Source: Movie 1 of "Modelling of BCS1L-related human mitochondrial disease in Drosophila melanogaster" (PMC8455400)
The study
The authors silence Bcs1, the fly counterpart of human BCS1L (a mitochondrial protein linked to assembly of respiratory chain complex III), by RNAi in the whole Drosophila body or in chosen tissues, and examine development, behaviour and metabolism.

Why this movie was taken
It belongs to the nervous system part of the work. Whole adult flies that have emerged from the pupal case are filmed in colour, without fluorescent markers. The driver elav-gal4 expresses a short hairpin RNA against Bcs1 in neurons; the label elav-gal4>UAS-shBcs1 marks this genotype. The control genotype in this part of the study is elav-gal4>+. The first frame carries no label and the last is labelled as knockdown; whether a control fly is also shown, and whether the same fly is seen throughout, is not known from the available information. No clock or scale bar is visible in the two frames checked, and the frame interval and playback speed are not stated.

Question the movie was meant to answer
What are the posture and movements of adult flies when Bcs1 is silenced in neurons?

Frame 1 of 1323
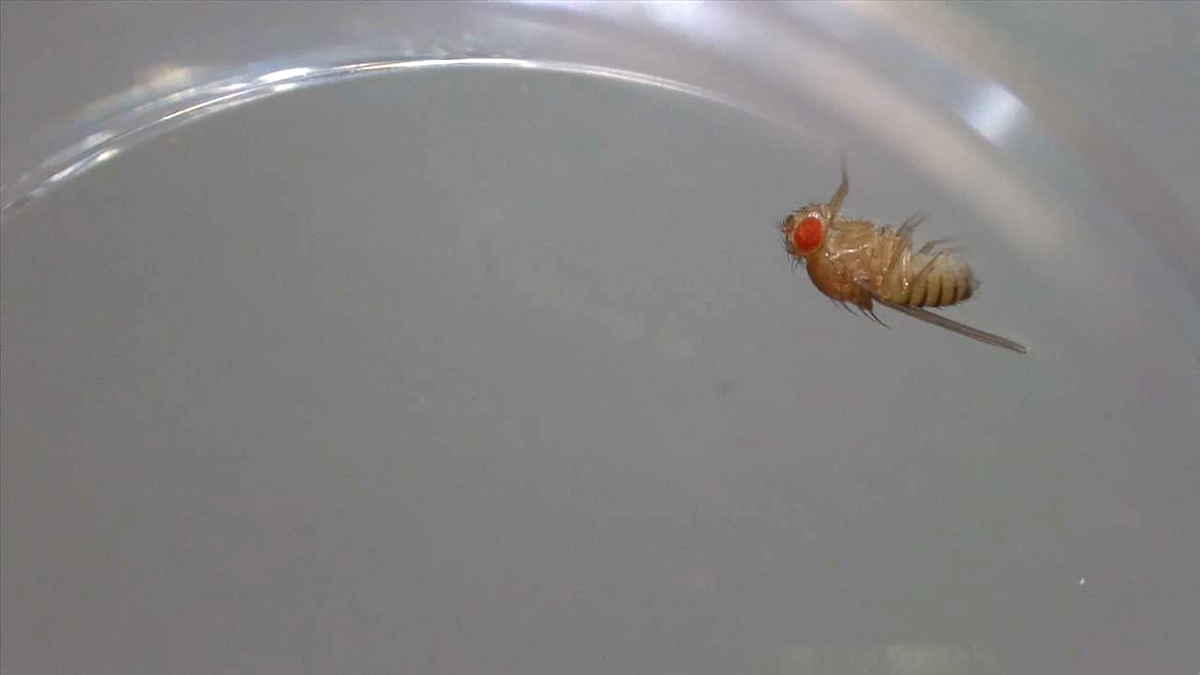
The system is an adult fruit fly's motor machinery: brain, thoracic ganglia with leg and wing circuits, motor neurons, and the muscles they drive. In a healthy fly, leg proprioceptors and loss of foot contact trigger quick righting, and thoracic circuits then coordinate the six legs for standing and walking. Neurons pay for this with ATP, much of it mitochondrial, spent on ion pumping and synaptic transmission. Bcs1's human counterpart helps insert the Rieske iron-sulphur protein into complex III, so silencing Bcs1 in neurons should limit respiration there while leaving muscle Bcs1 untargeted. The movie asks whether posture and movement survive that.

The fly has emerged and its wings are expanded, so development reached adulthood, yet it is not standing. It lies tipped onto its back and side, with its legs raised off the dish and its wings trailing beneath the abdomen. A foreleg reaches outward, and the leg tips look smeared, which could mean movement but also tips held out of focus, so one frame cannot even show whether the fly is active. The posture would fit failed righting from poor neuronal control, but it could equally come from a recent fall, handling, death or lingering anaesthesia, and no label yet gives the genotype.

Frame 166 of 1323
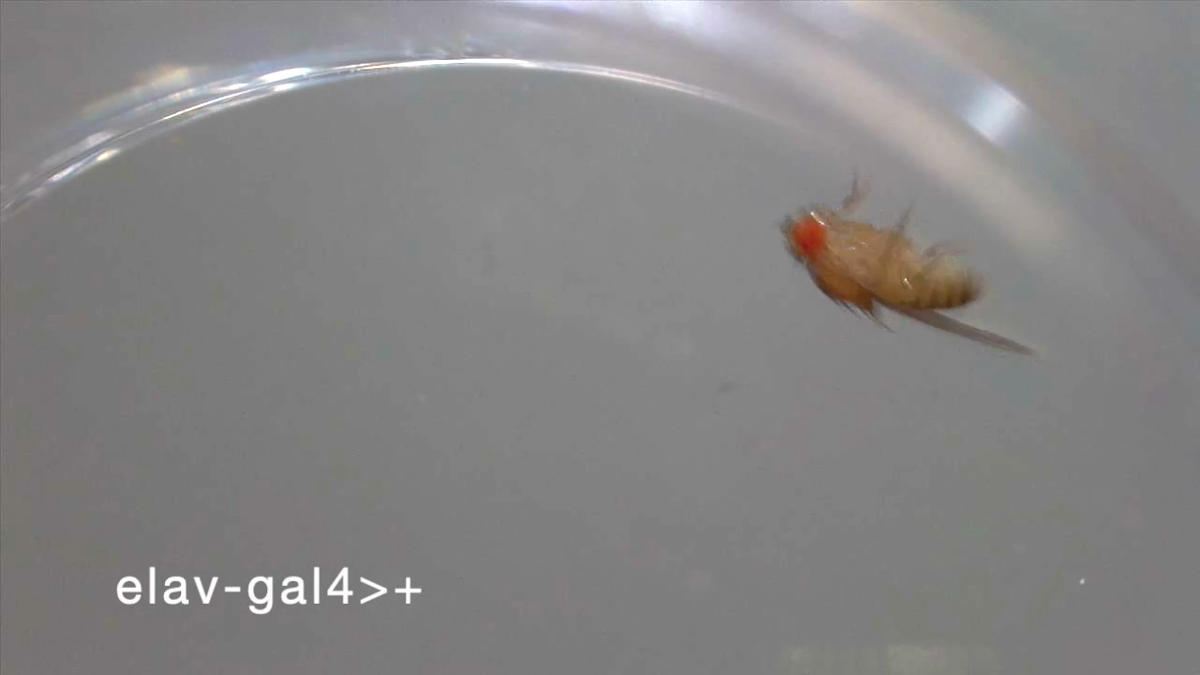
The label identifies this fly as elav-gal4>+, the control with neuronal Bcs1 untargeted, so lying overturned here cannot be a Bcs1 effect, and my earlier suggestion of failed righting from poor neuronal control does not apply to this animal. The likelier reading is a fly placed on its back to test righting, or one still waking from anaesthesia; the frames do not say which.

Its motor system works in two bouts separated by rest. First the abdomen swings up and down several times over about 50 frames and, at the strongest swing, carries the wings with it, while the forelegs hold almost still; abdominal motor neurons are probably bending the body wall and pressing the wings against the dish. The fly then lies quiet for a similar time. In the last 20 or so frames head, thorax, abdomen and legs all move at once while the dish stays sharp, so thoracic circuits have probably begun recruiting several legs and trunk muscles together, perhaps the start of a righting attempt. The fly remains overturned, so righting has not yet succeeded.

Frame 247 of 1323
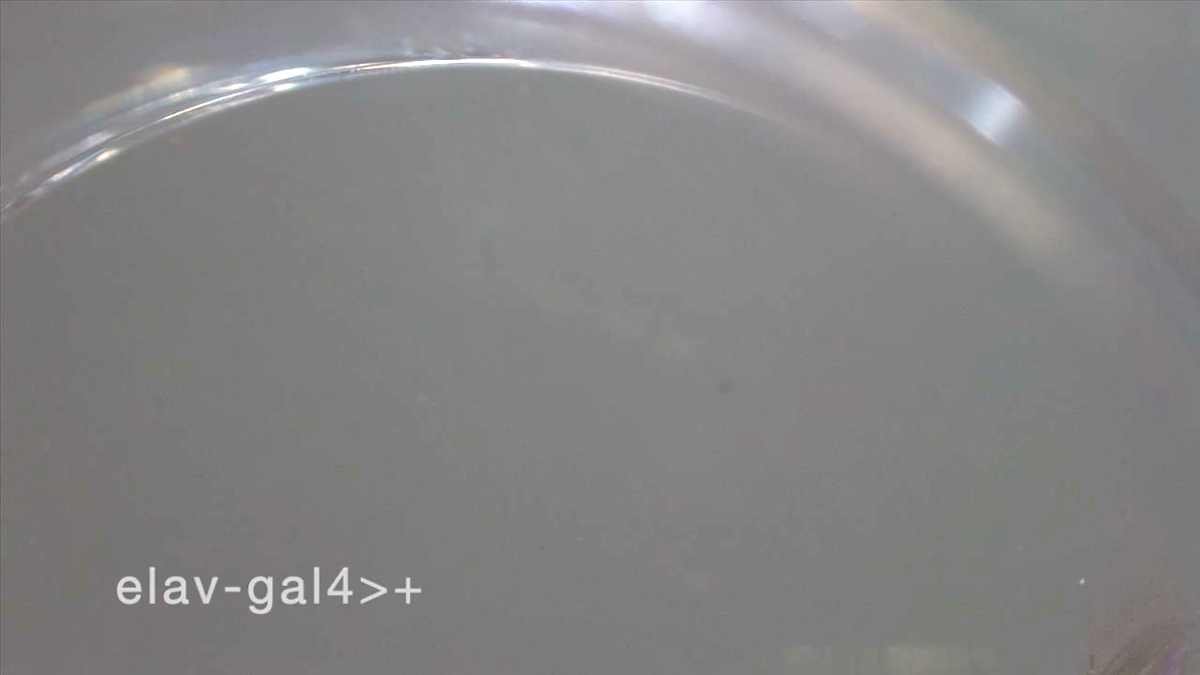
The control fly rights itself and leaves head first, showing that with neuronal Bcs1 untargeted its nervous system can turn an overturned body into directed locomotion. The whole-body movement noted before does lead to righting, after one more downward flick of abdomen and wings and a brief pause: the fly swings and rolls, abdomen bands and wings foreshortened, then appears upright with its wings folded back along the body. It covers nearly two body lengths within about 30 frames, then slows as it leaves the field.

Underneath, leg circuits in the thoracic ganglia probably drove uneven pushes to roll the body, then switched to a walking rhythm once the feet regained contact. The foot contacts are too blurred to show the gait, and a brief hop during the fast phase cannot be ruled out. No tool touches the fly, so its own muscles probably did the work. Deep anaesthesia is now unlikely, though why it paused beforehand remains unclear. This sets the benchmark for the knockdown, but each image is held or blended over several frames here, so frame counts are not a safe measure of real time.

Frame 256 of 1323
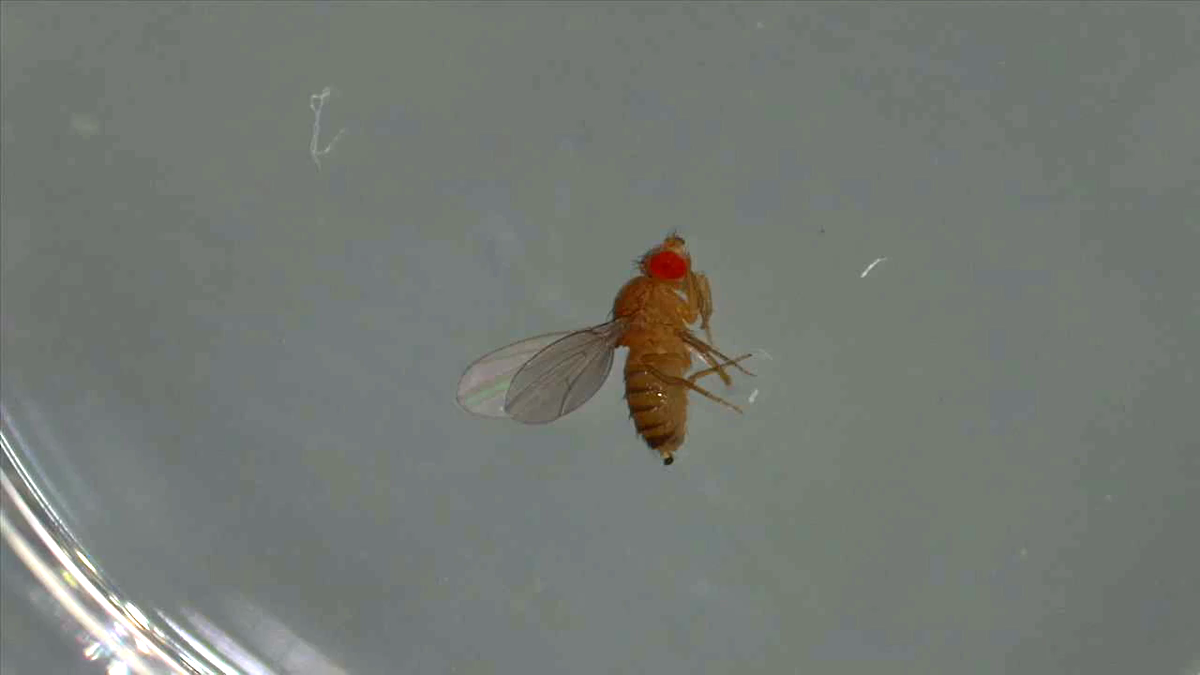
The control's record ends here, and the film cuts to another recording of a fly with no label yet. It is probably the knockdown, but the posture cannot confirm that. This fly is not supporting itself on its legs: it lies on its side, forelegs folded beneath the head and the other legs reaching out from the underside, feet apparently not planted. Both wings stand away from the back instead of lying folded over the abdomen, as they did once the control was upright.

Small direct muscles in the thorax, set by wing motor neurons, normally hold the wings folded. If this is the knockdown, poorly powered neurons might be giving those muscles and the leg muscles the wrong drive. Lying on the side could simply push the wings out, and anaesthesia can also leave flies with raised wings. The wings are fully expanded, so the wing expansion that follows emergence succeeded. The fly has been in view too briefly to judge movement or righting.

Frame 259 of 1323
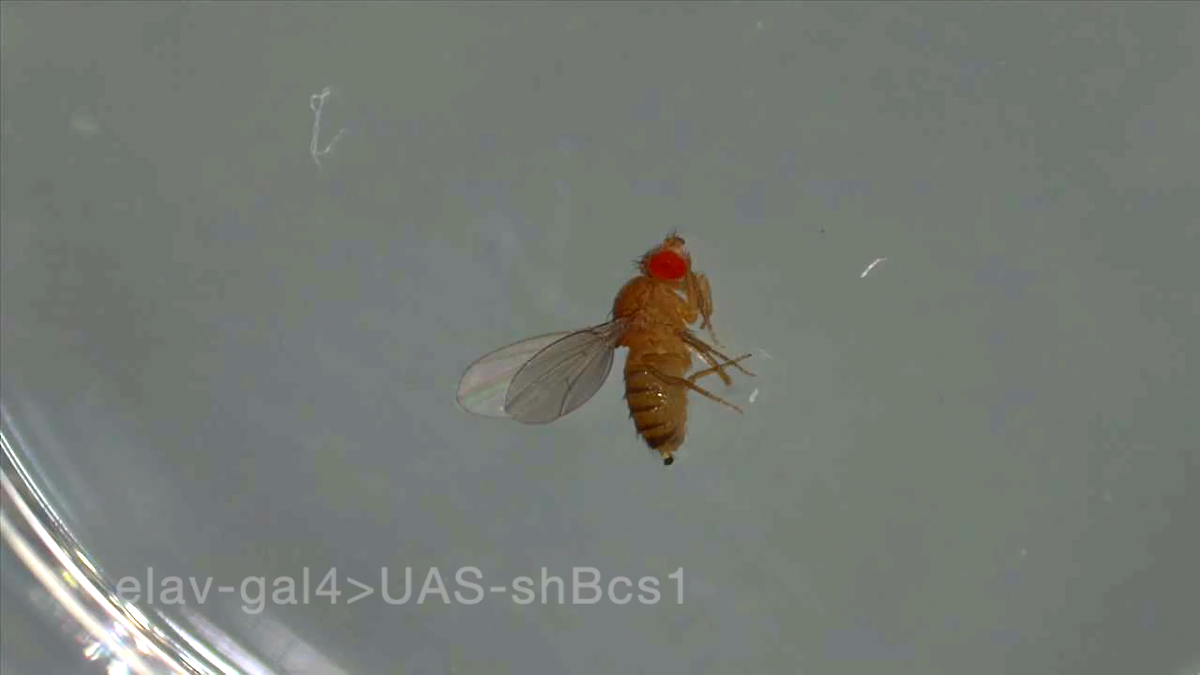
The label now confirms that this is the neuronal knockdown, elav-gal4>UAS-shBcs1, so the genotype suggested in the last note holds and the side-lying posture belongs to a fly whose neurons express the hairpin against Bcs1. Its motor system makes no postural move in these three frames: the wings stay out from the back and the legs stay off their footing. The tip of one foreleg does point slightly farther outward than before, a small shift that may be a tarsal movement but is not a step or a kick.

So short a view says nothing about paralysis, since the control also lay quiet between its abdominal swings and its righting. Both flies start off their feet, so the informative comparison is whether this one can recruit its legs to turn over. If complex III is limiting in its neurons, motor circuits might fail to fire at all, or fire without coordination. Those two outcomes would look different, as limp legs or as ineffective leg movements.

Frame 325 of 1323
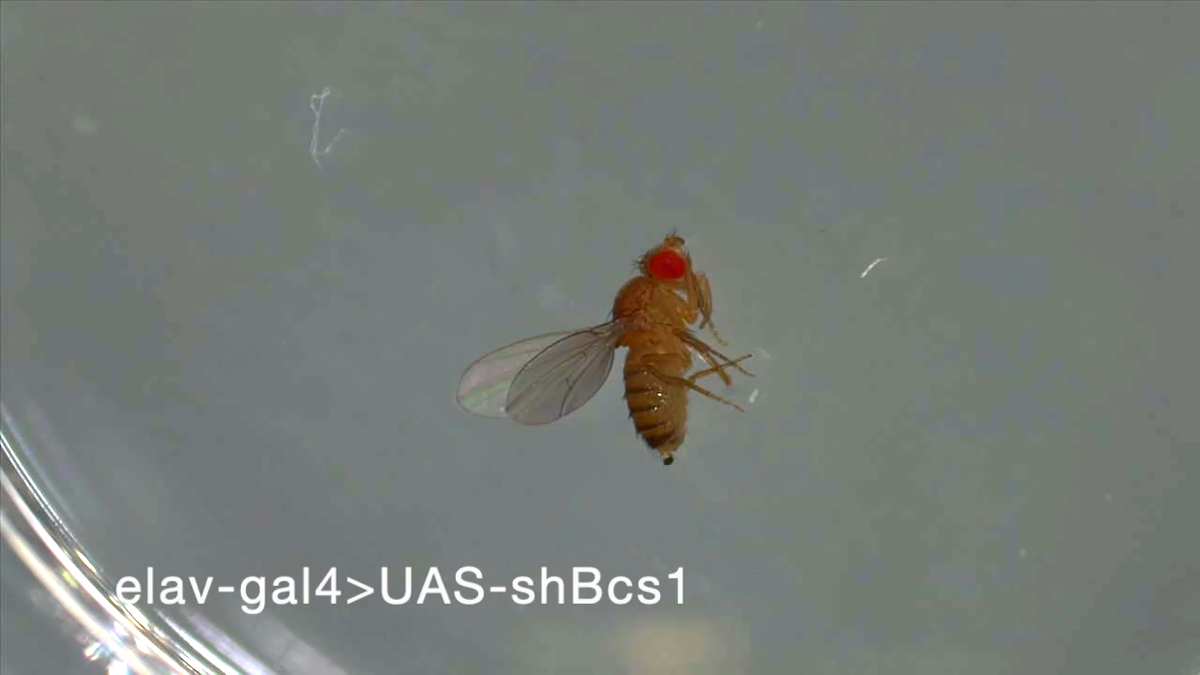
The knockdown fly's motor system keeps one foreleg tip moving but produces no righting, stepping or kicking. The forelegs stay folded beneath the head, yet the slender end of one, probably its tarsus, draws in to lie straight, swings outward, draws in and swings outward again, roughly once every 30 frames, while the dish stays fixed. The other legs keep their angles, and the wings remain out from the back.

Of the two outcomes raised before, this is not absent motor output: repeated, similar strokes of a single leg end argue against death and against passive settling. Foreleg motor neurons in the thoracic ganglia are probably firing in a slow rhythm and still driving their muscles, which the hairpin does not target. What is missing is spread, since neither the middle and hind legs nor the trunk joins in, whereas the control moved its abdomen and then its whole body. Energy-limited neurons might sustain such small local output and no more, though a fly waking from anaesthesia could look the same.

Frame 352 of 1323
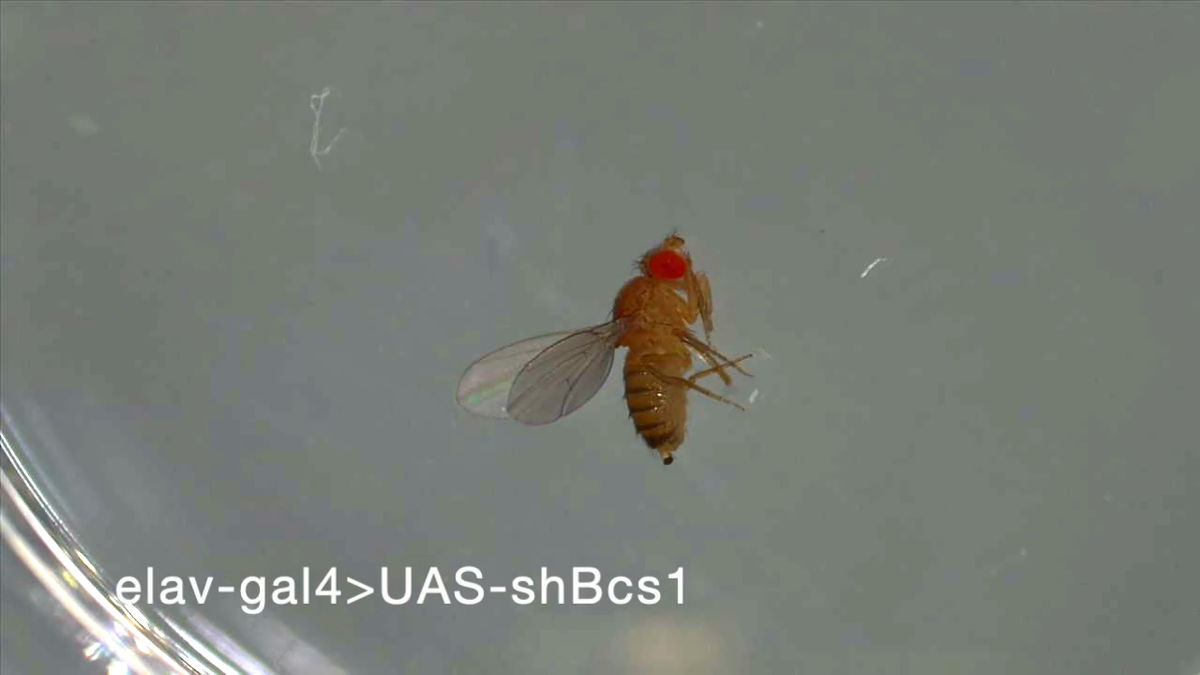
The knockdown fly's foreleg rhythm continues, and a second part of the foreleg pair now joins it. The slender tip that had been swinging in and out points outward early on and draws in again late in the interval; as it does so, a darker leg end beside it, probably belonging to the other foreleg, swings from the body side to the outer side. The middle and hind legs keep their angles, the wings stay out, and the trunk does not roll.

Motor neurons to both forelegs can therefore probably fire and drive their muscles, which the hairpin does not target. Righting needs several legs recruited together with enough force to turn the body, and nothing of that kind appears here. Neurons short of ATP might manage small, repeated local output without sustaining that wider drive, but a fly waking from anaesthesia could also begin with small leg movements. Movement confined to the folded forelegs cannot separate weak from uncoordinated control.

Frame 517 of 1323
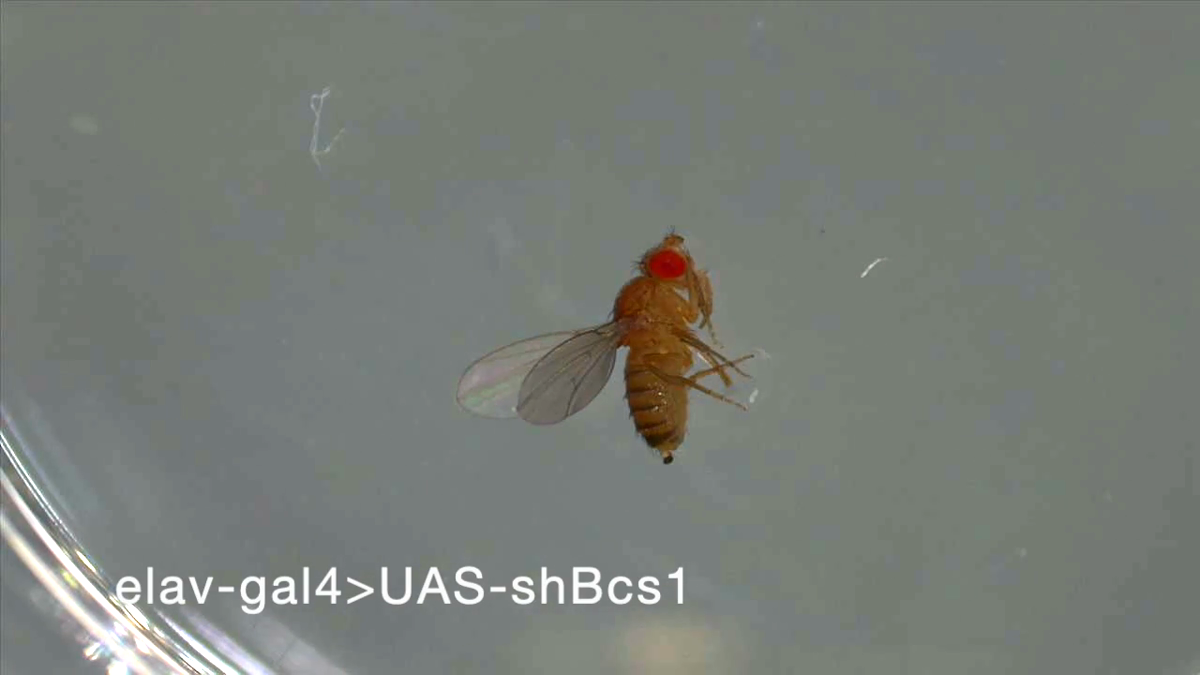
The knockdown fly's nervous system keeps up small, local movements but not the wider effort needed to turn over. The foreleg tip beneath the head swings out and back about six more times, one cycle every 25 to 30 frames, so this is a slow repeated rhythm and not passive settling. Near the end, the nearer wing, until now almost still, jerks about two degrees toward the abdomen and then begins to creep back. The head and trunk do not roll, and the other legs hold their angles.

Some motor neurons to the foreleg are therefore probably firing rhythmically, and the wing jerk may come from the small muscles at its hinge or from a brief thoracic contraction. Energy-limited neurons might manage such output without recruiting several legs together, though lingering anaesthesia remains possible. By frame count this fly has stayed down longer than the control did before leaving, but the control's images are held over several frames, so the two waits are not on one time scale.

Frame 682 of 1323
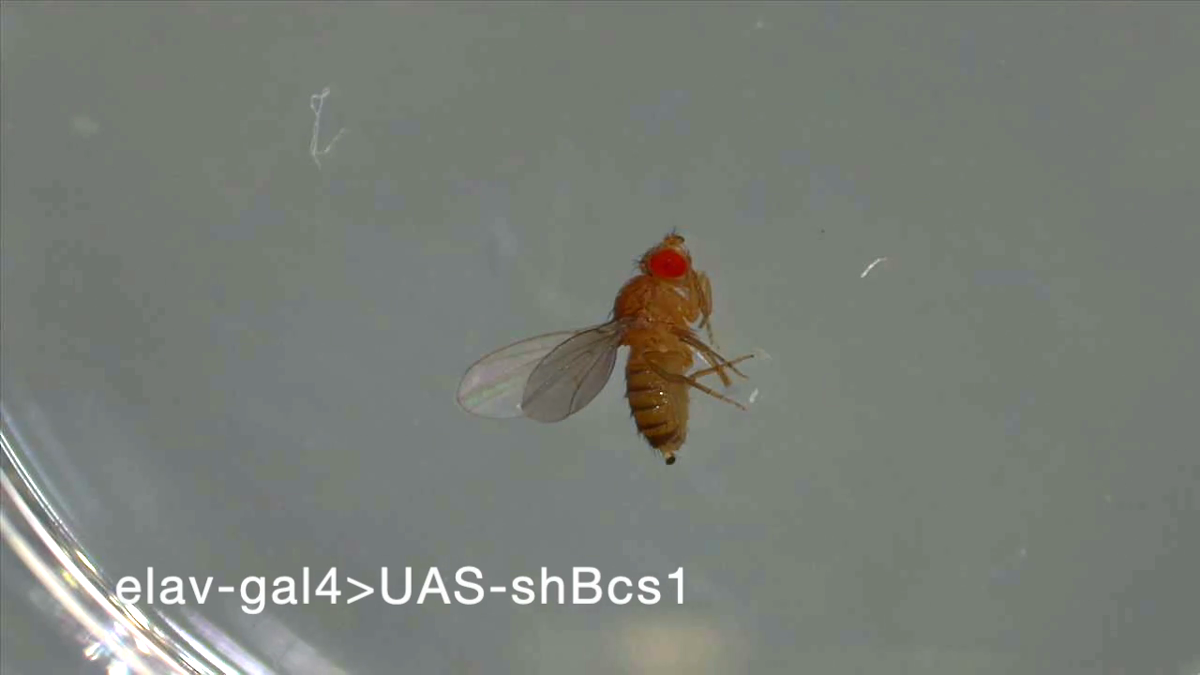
The knockdown fly's nervous system adds a second small output: it is still on its side, with no roll of head or trunk and no kick or step, but the nearer wing now twitches again and again. It jerks abruptly toward the abdomen about ten times, by one to four degrees, and after each jerk creeps slowly back outward, so there is little net change. The foreleg tip keeps swinging in and out as before, and the abdomen tip shifts only marginally.

Fast onset and slow return suggest brief contractions, of hinge muscles or of the thorax, followed by elastic recoil of the hinge; the wing movement in the last note was the first of this series. Motor neurons to wing and foreleg therefore probably still reach their muscles. What seems missing is the coordinated, sustained leg drive that turned the control over. Neurons short of ATP could fail at that demand while sparing small outputs, but the movie measures neither ATP nor firing, and deeper or more recent anaesthesia in this fly is not excluded.

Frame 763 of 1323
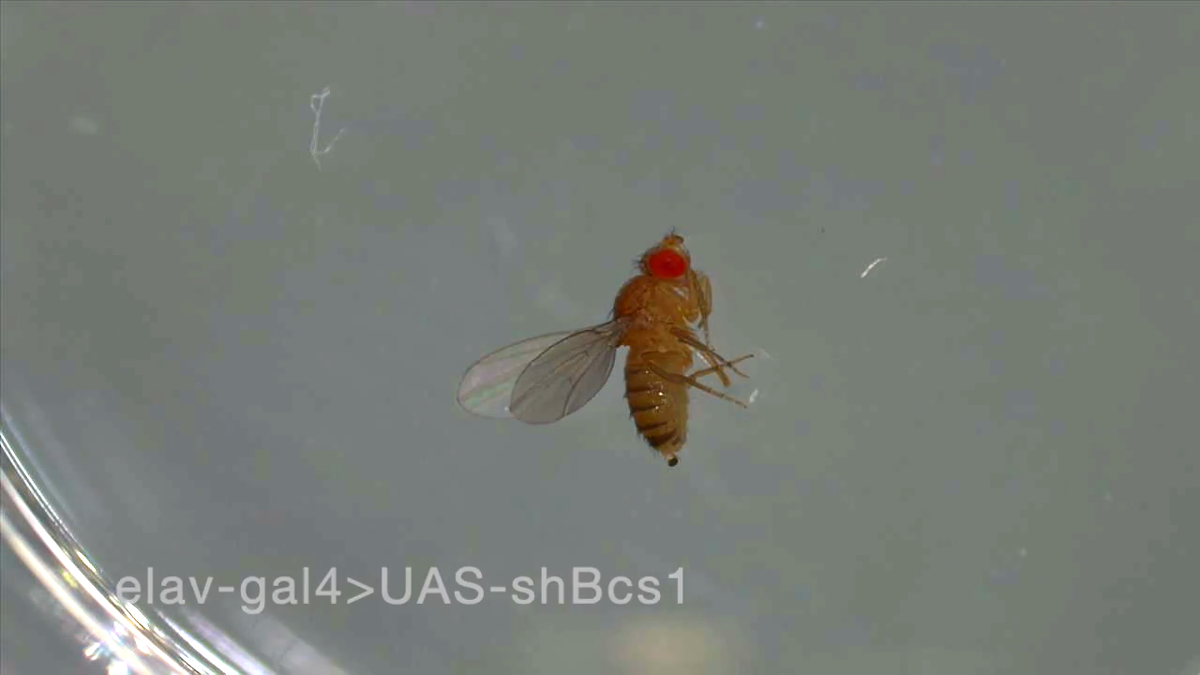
The knockdown fly's motor system continues the same two local outputs, with the wing twitches becoming smaller. The nearer wing jerks toward the abdomen about five more times, by roughly a degree or less each, and creeps outward between jerks; because the returns now exceed the jerks, the wing ends two to three degrees farther from the abdomen than it began. The jerks probably reflect brief contractions at the hinge or in the thorax and the creep elastic recoil, so the outward drift is the sum of weakening twitches and does not argue against working motor neurons.

The foreleg tip swings out and in several times and ends lying straight, and the abdomen tip shifts very slightly, too little to call a deliberate bend. The head and thorax do not roll, and the other legs neither kick nor reach for the dish. This activity still does not build into the multi-leg drive the control used to right itself; neuronal energy shortage is a plausible cause, though not tested here.

